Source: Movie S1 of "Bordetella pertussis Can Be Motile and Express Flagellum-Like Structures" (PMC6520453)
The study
The authors grow laboratory strains and clinical isolates of B. pertussis, the whooping cough bacterium, in soft (0.4%) agar. They test whether the bacteria spread through it, how the BvgAS two-component regulatory system and added serum affect this, and what is on the cell surface.

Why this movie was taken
It accompanies the soft-agar assays by looking at live individual bacteria. The strain is wild-type BP338 (Tohama I background), grown for 48 h on soft-agar plates containing 40 mM MgSO4, which chemically shifts the bacteria to the Bvg(−) phase. Bacteria were taken from the outer edge of the zone of growth around the inoculation point. Magnification is stated as 1,000×. No fluorescent marker or stain is mentioned. It is a single portrait view with black bars at the sides; the size and position of the bright circular area differ between the first and last frames. No scale bar, clock or frame interval is given.

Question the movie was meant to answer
How do individual live bacteria from this sample behave over time, and do any of them change position relative to their neighbours?

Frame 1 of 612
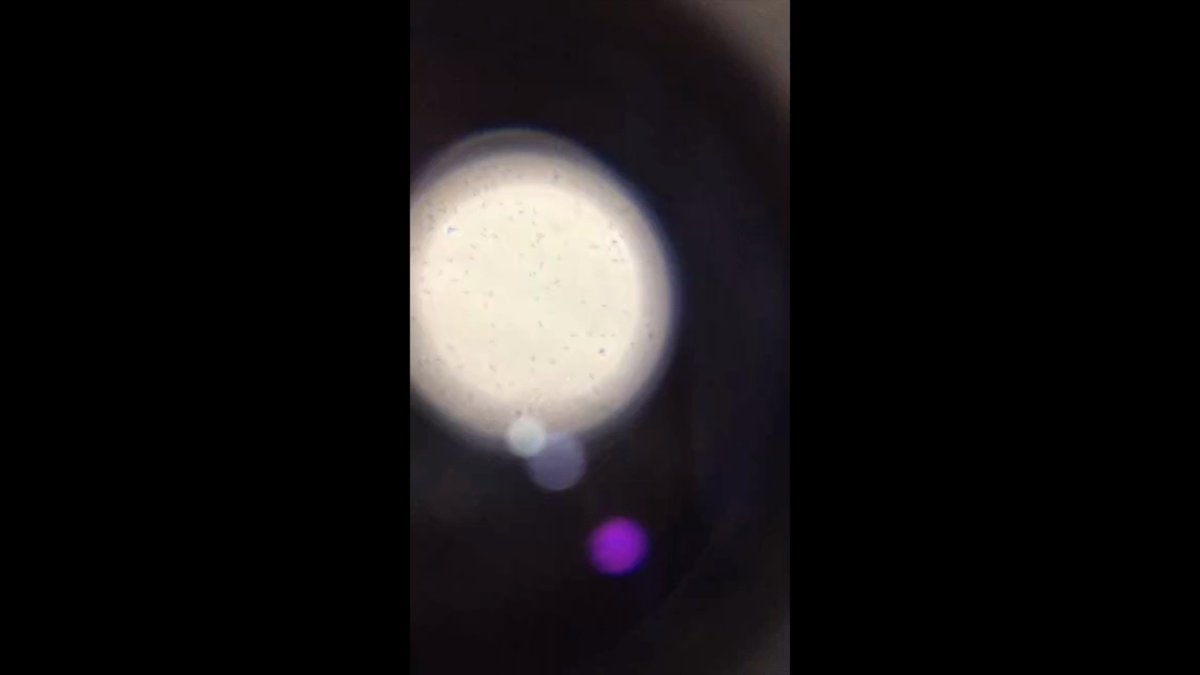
These are wild-type *Bordetella pertussis* cells, small Gram-negative coccobacilli, taken from the outer edge of their growth zone in soft agar. Their behaviour is set by BvgAS: the membrane sensor kinase BvgS passes phosphate through a relay to the regulator BvgA, which then switches on adhesin and toxin genes. Sulfate quiets BvgS, so 48 h on 40 mM MgSO4 should have left these cells in the Bvg(−) phase, with virulence genes off and Bvg-repressed genes released [PMC12805831]. In the relative *B. bronchiseptica*, that release includes the flagellar regulon, and the cells swim. *B. pertussis* carries flagellar genes but has classically been called non-motile, and *flhA*, an export-apparatus gene, has been considered disrupted in Tohama I. The movie tests whether individual cells propel themselves, since a growth zone can also widen by division alone.

For now, the bacteria are a sparse population of short rods and dots, mostly single, with a few close pairs that could be recently divided cells or chance neighbours. Their long axes point in many directions, without the alignment of a packed swarm. Some are fainter and blurred, probably because they lie at different depths in liquid. One frame cannot separate swimming from Brownian jiggling, drift or attachment; the test is whether a cell travels persistently past its neighbours.

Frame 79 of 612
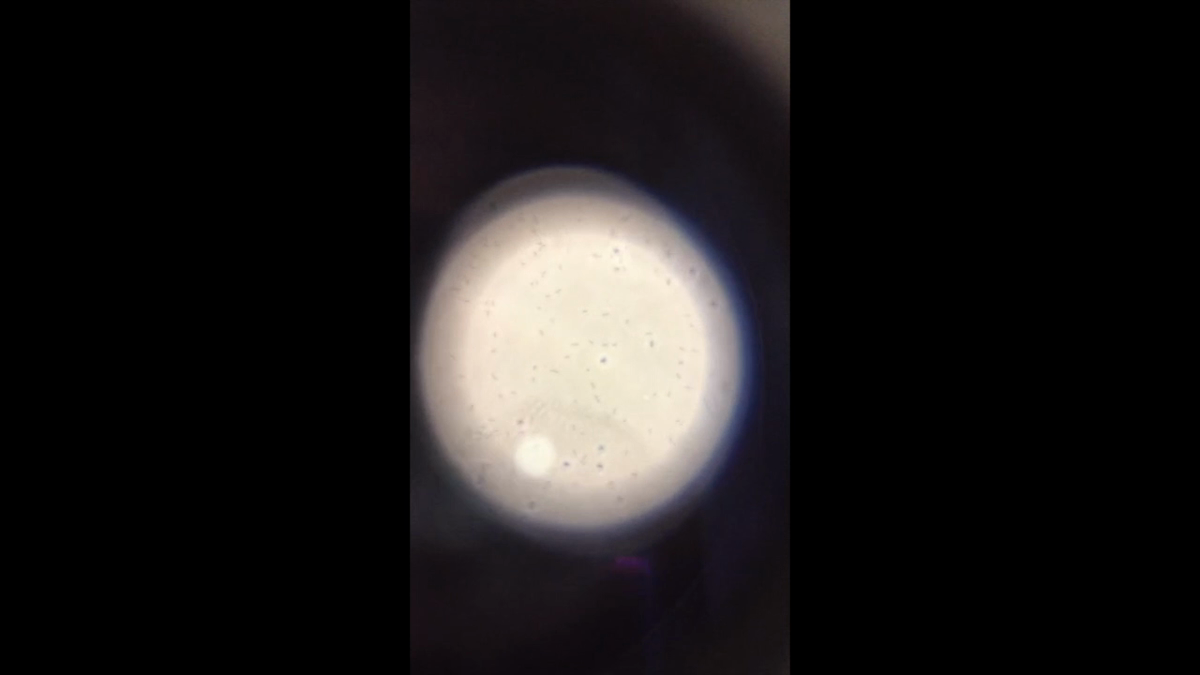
At least one bacterium travels past its neighbours while most stay put. It starts a few body lengths from the thicker rod, passes close beside it and curves onward, ending about eight body lengths from its start. At ordinary video speed, 78 frames last about 2.6 s, so it averages three to four body lengths per second. It holds its heading along a smooth arc, which points to propulsion rather than jostling, although one path alone cannot exclude a local current. A second cell moves about four body lengths toward the dense particle by a more wandering route, which diffusion could also give.

The other rods keep their spacing and angles, apart from one slow shift shared by all of them, which comes from the sample or the camera. A freely suspended cell this small should jostle away from its neighbours within seconds, so this majority is probably resting on or stuck to the glass, or held in carried-over agar. Since Bvg(−) cells should make little of the Bvg-activated adhesins, such as filamentous hemagglutinin, the hold may be nonspecific. The sample therefore contains held cells and at least one probable swimmer.

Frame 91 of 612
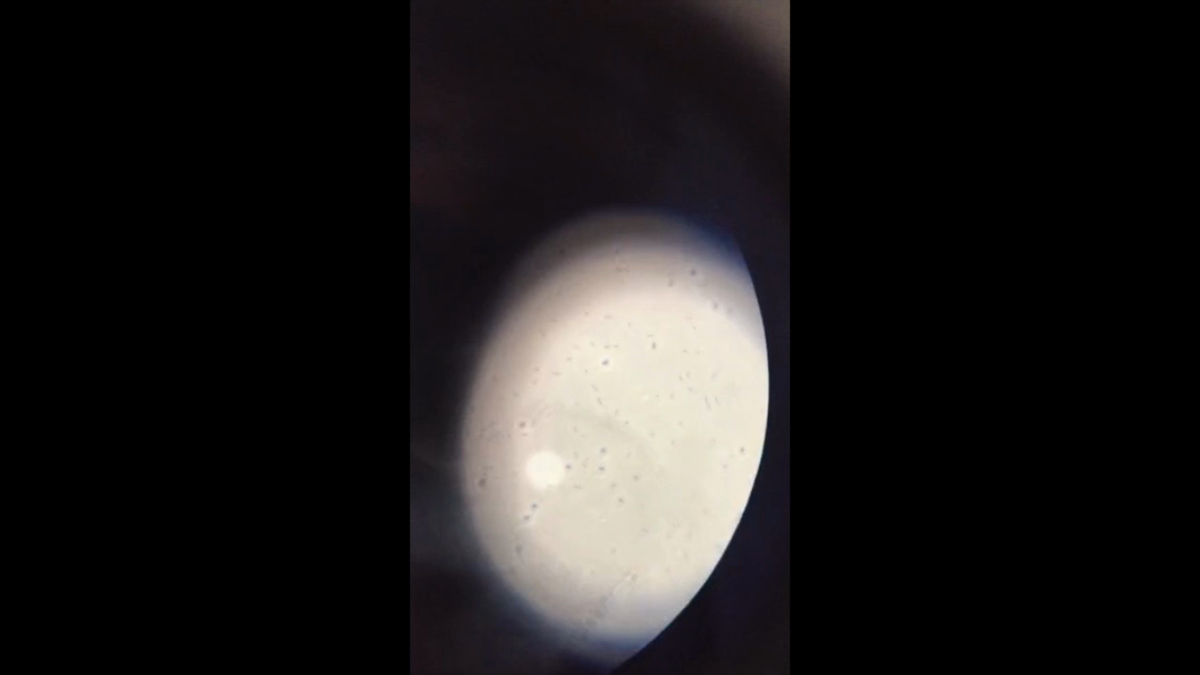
The swimming cell continues along the same arc beyond the thicker rod while the held bacteria stay in place. It covers about two body lengths in twelve frames, roughly 0.4 s at ordinary video speed, a little faster than its earlier average. A free cell could diffuse nearly that far in the time, so the evidence is its unchanged heading and not the distance alone.

The rods beside the dense particle, including the pair just above it and the thicker rod off to one side, keep their spacing and angles while everything shifts together by less than a cell length or so. The lit area has slid, uncovering more cells and a loose, faint trail of clumped material, so these are not new arrivals. One caution is that dirt in the optics would also hold a rigid pattern, so the rounder, darker spots among the held population may not all be bacteria. The travelling cell cannot be dirt of that kind, because it moves relative to the pattern.

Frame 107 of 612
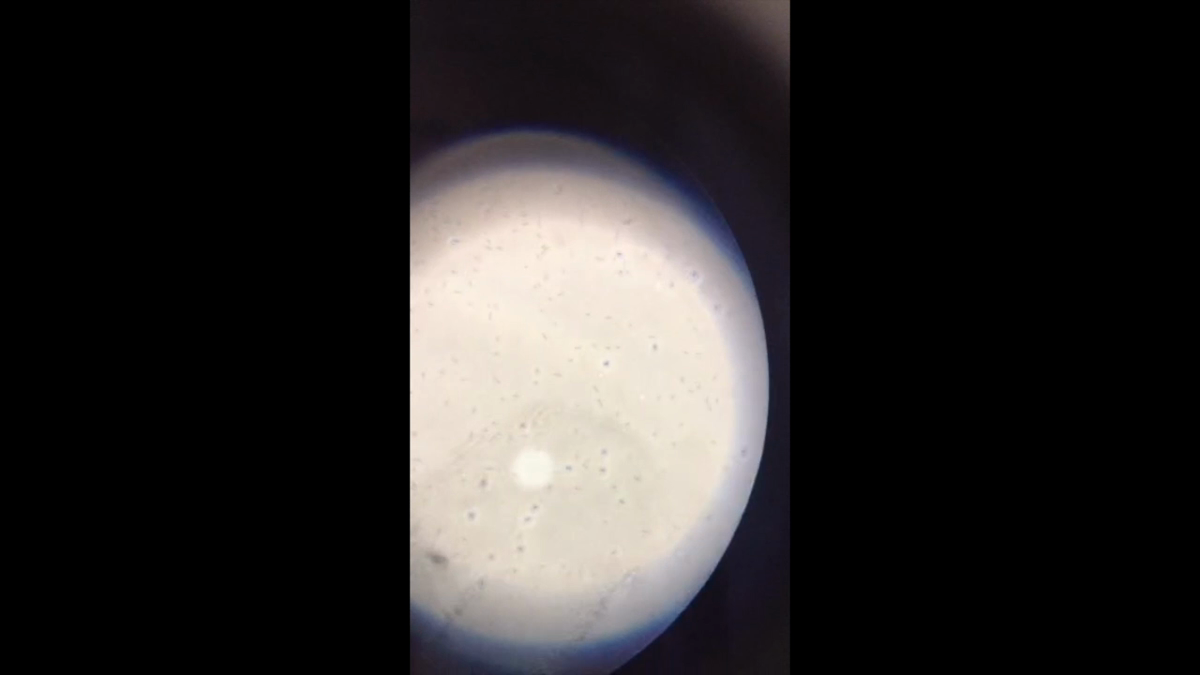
The same cell swims on, away from the thicker rod, by a further two to three body lengths in about 0.5 s at ordinary video speed, still on its curved course. The lit area has widened to uncover many more short rods, and once in view these keep their places. The pair above the dense particle and the scattered rods further out also hold their spacing and angles. The newly visible cells are mostly single and unaligned, like the first ones, so stillness is common and not peculiar to one patch.

The contrast raises the question of why one cell moves and its neighbours do not. Stillness does not show that the others lack flagella. In other bacteria, an ion gradient across the inner membrane drives the flagellar motor, and *B. pertussis* is a strict aerobe that relies on respiration to maintain its gradient. Filaments sheared off during sampling, sticking to glass or expression by only a minority would each leave most cells still; a general loss of oxygen fits less well while a neighbour is moving.

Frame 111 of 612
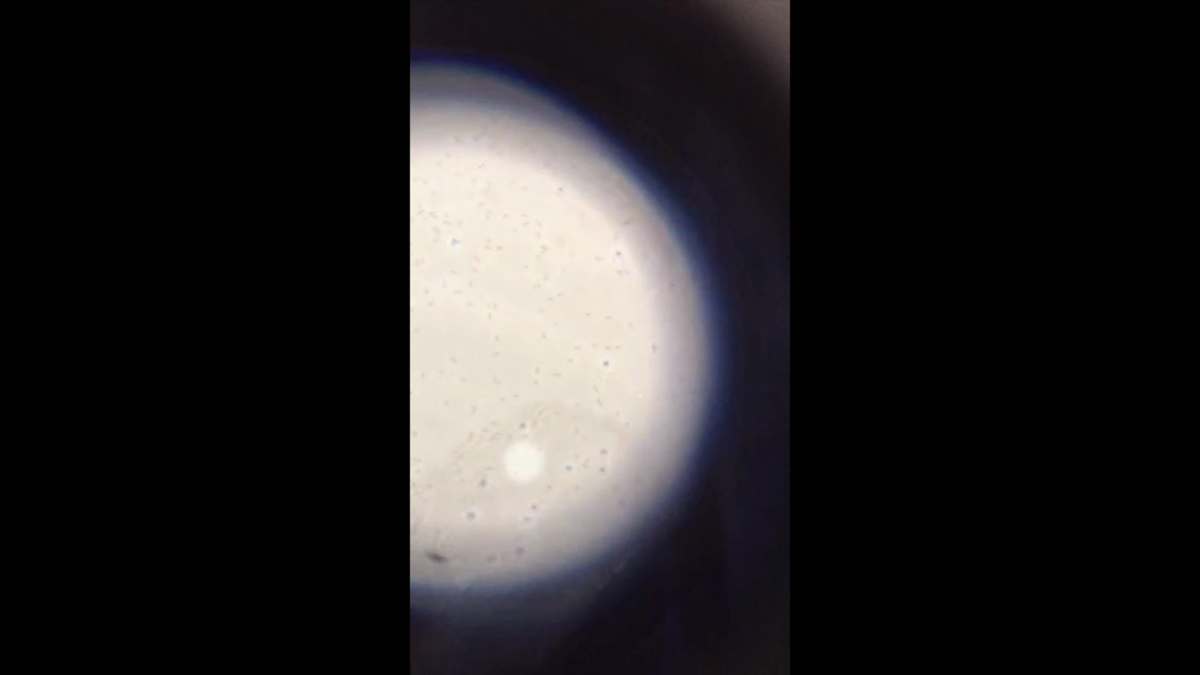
The swimming cell advances by about half a body length before it nears the edge of the light, and the held bacteria do not move. The pair above the dense particle and the rods around it keep their spacing and angles. Cells toward the edge fade only because the light has slid off them, so they have not left. The pale disc shifts slightly past the bacteria along with the light, so it is probably glare, not a moving body.

This interval adds little by itself. At ordinary video speed, four frames last about 0.13 s, and a free cell would diffuse perhaps half a micrometre in that time, about as far as the swimmer goes. The case for swimming therefore rests on the long, smooth path already followed, and the case for attachment rests on the neighbours that held still throughout it. Growth cannot be judged either, because *B. pertussis* takes hours to double.

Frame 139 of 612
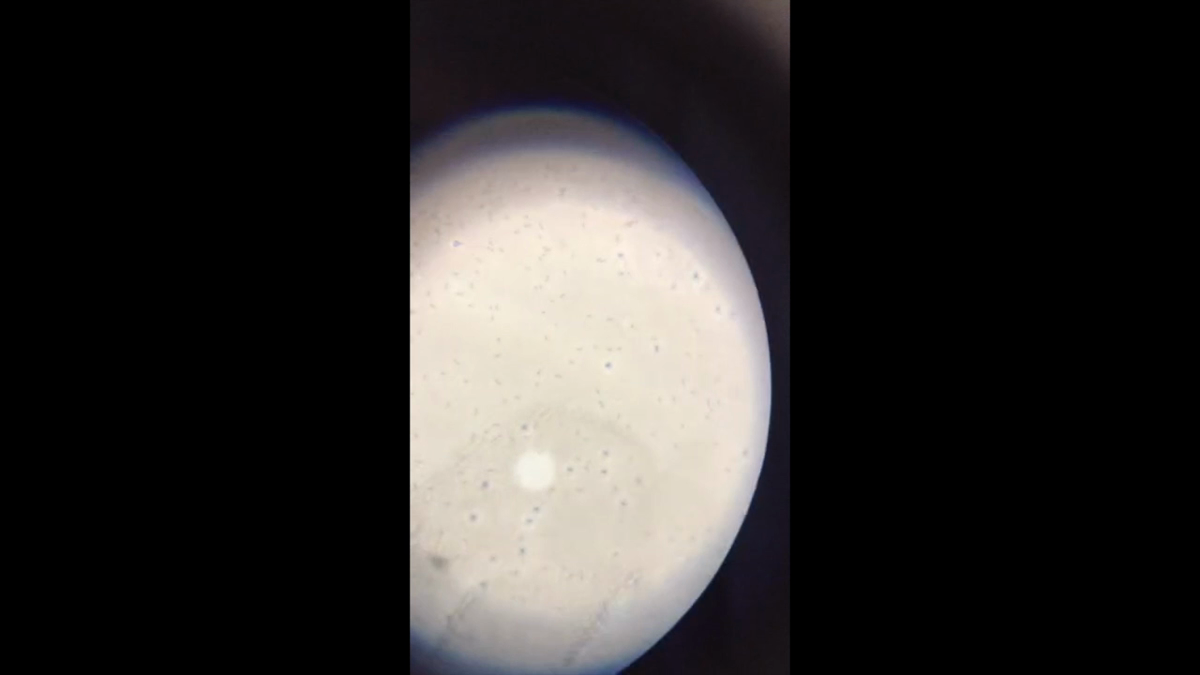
Swimming continues beside a held majority. Beyond the thicker rod, a cell on the course of the earlier swimmer, probably the same one, covers about three body lengths in 0.7 s at ordinary video speed. A paler body, probably a cell out of focus, travels some six body lengths on a nearly straight line toward the row of rods above the dense particle. Being out of focus while moving would mean that it swims above or below the layer of held cells.

The rods around the dense particle keep their spacing and angles, apart from a small shift shared by all of them. Their steady angles add something. In other bacteria, a cell stuck to glass by a flagellar filament spins or pivots as its motor turns. No clear pivoting appears here, so these cells are probably held by the cell body, though a slight wobble on such tiny rods could be missed. A held body could mask a working motor.

The widened light uncovers further cells and two loose trails of material, possibly agar or debris. None of these is evidence of arrivals.

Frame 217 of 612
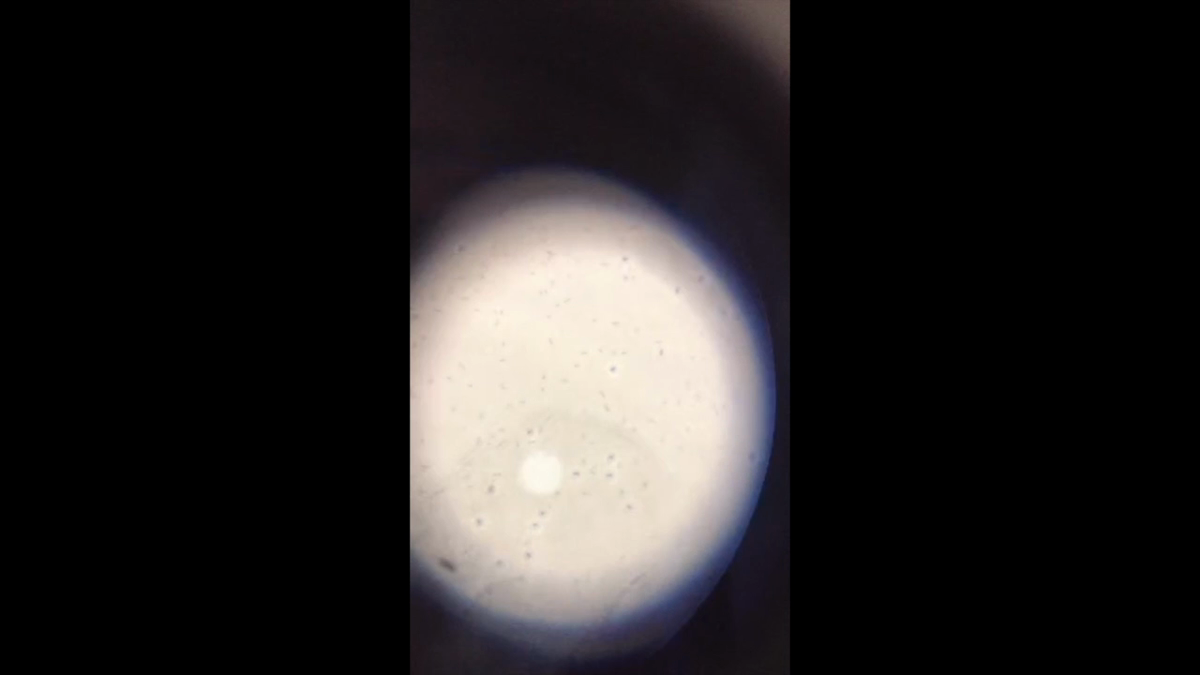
Several bacteria now swim in different directions among a majority that stays held. One leaves the two slanted rods near the dense particle and travels about nine body lengths toward the paired dark spots beside the pale glare. Another enters from the open side of the field and covers about seven body lengths in 1 s at ordinary video speed, heading back toward those slanted rods. Two more move along separate paths on the side of the dark fragment, by about seven and five body lengths. A free cell this small should diffuse only about two body lengths in the 2.6 s of this interval, and differing headings are hard to explain by one current, so these cells are probably driving themselves.

The rods flanking the dense particle, the thicker rod and the scattered cells further out keep their spacing and angles, with one small shared shift, so attachment or trapping remains well supported for them. Cells at an expanding edge are often enriched for swimmers in other motile bacteria. Swimmers are present in this edge sample, but without cells from the centre of the zone, enrichment cannot be judged.

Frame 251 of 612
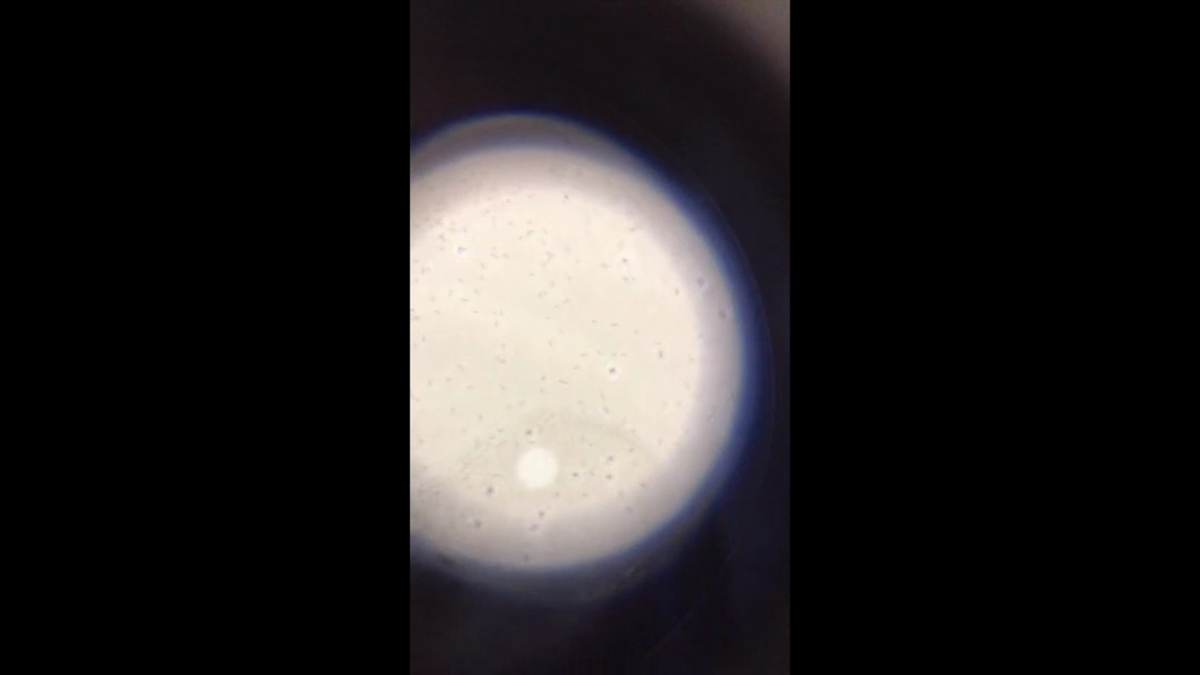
The bacteria give their clearest sign of active swimming so far. The cell approaching the slanted rods crosses just past them and on toward the pale glare side, covering about 12 body lengths in 1.1 s at ordinary video speed on an almost straight line. On the side of the dark fragment, one cell swims toward the fragment while another swims away from it, and they pass each other within a few body lengths. A current would carry close neighbours the same way, and diffusion would not keep either cell on course, so the cells must be propelling themselves. Flagella are the likely engine, as in Bvg(−) *B. bronchiseptica*, but they are too thin to be seen here.

The majority remains held, including the patch of short rods uncovered as the light slides across. Even where they lie closer together, these cells remain mostly separate. In other work, filamentous hemagglutinin mediates cell-to-cell adhesion in *B. pertussis* [PMC3245231], and Bvg(−) cells should make little of it. The dispersal therefore fits sulfate modulation, but dilution or mixing during sampling could produce it too.

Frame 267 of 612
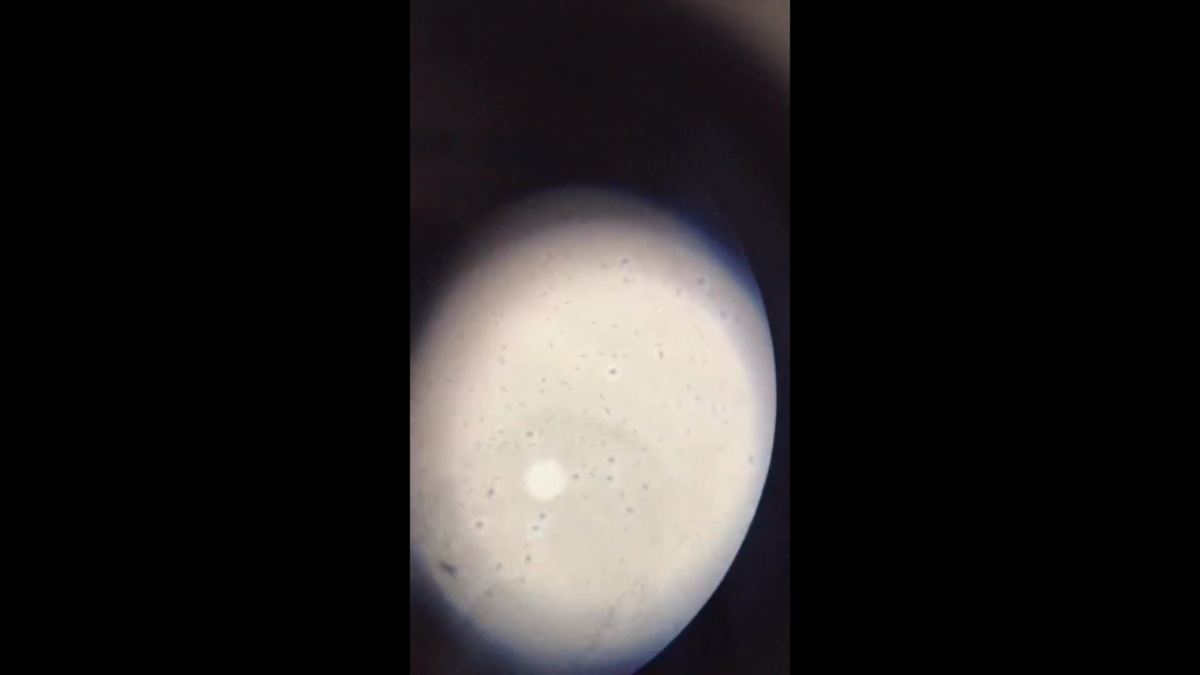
The fast swimmer leaves the slanted rods behind and covers another three body lengths in about 0.5 s at ordinary video speed. The pair that passed each other near the dark fragment draws apart, each moving a further one or two body lengths the way it was going. Keeping their opposite headings after the encounter supports self-propulsion and shows that the cells neither stuck together nor dragged one another along.

The bacteria around the dense particle, including the thicker rod off to one side, remain held at the same spacing and angles. The cells on the far side fade because the light slides off them, and the rods and dark, oversized fragment now exposed were already in place.

A tiny bright point some distance above the thicker rod shifts relative to it by about a cell length. A free cell could diffuse that far, so this point is not counted as a swimmer.

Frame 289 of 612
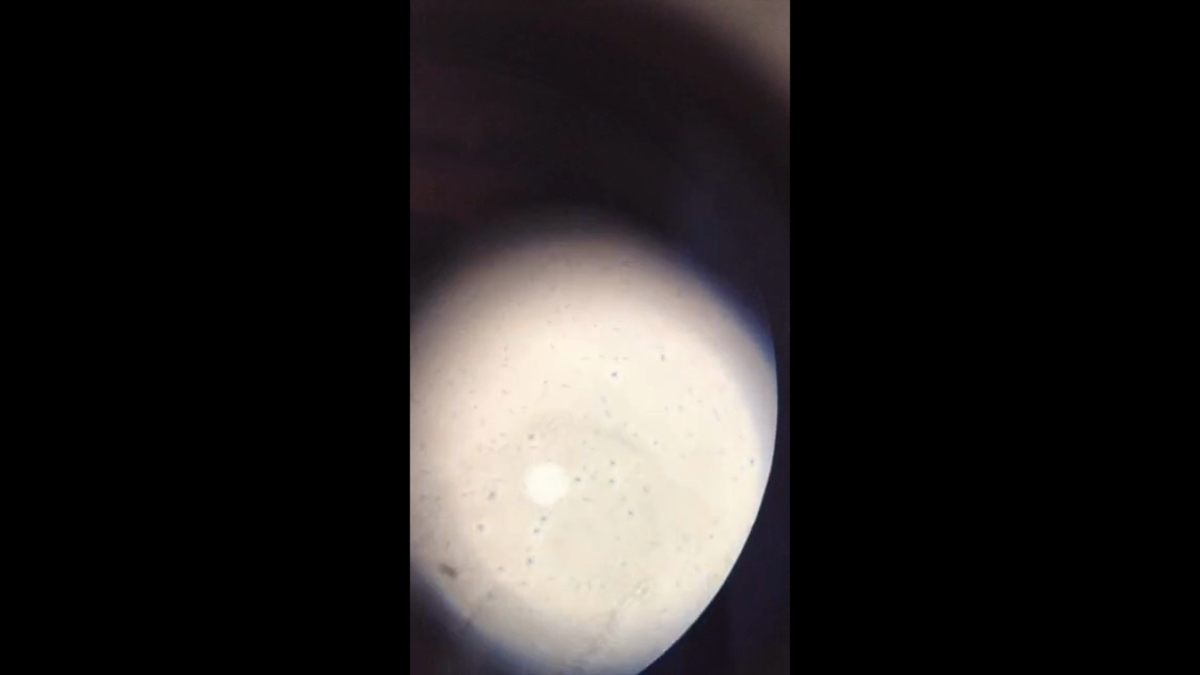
Several bacteria keep swimming near the pale glare while their neighbours remain held. Beyond the paired dark spots one cell moves about two body lengths away from the glare, and another moves about two body lengths toward the slanted rods, on a different heading, in about 0.7 s at ordinary video speed. The earlier fast swimmer can be followed only briefly before it is lost. The row of rods above the dense particle, the two slanted rods and the thicker rod keep their spacing and angles, apart from one small shift they all share.

The bright point above the thicker rod cannot be followed reliably. The light withdrew from that area and then returned, so it stays unresolved.

Physical sticking is not the only possible brake on the held cells. In *B. bronchiseptica*, overproducing BdcA, an enzyme that makes cyclic di-GMP, inhibits flagellar motility, although *B. pertussis* lacks that particular enzyme [PMC12805831]. Other enzymes might do the same in surface-held cells, but these frames cannot test that.

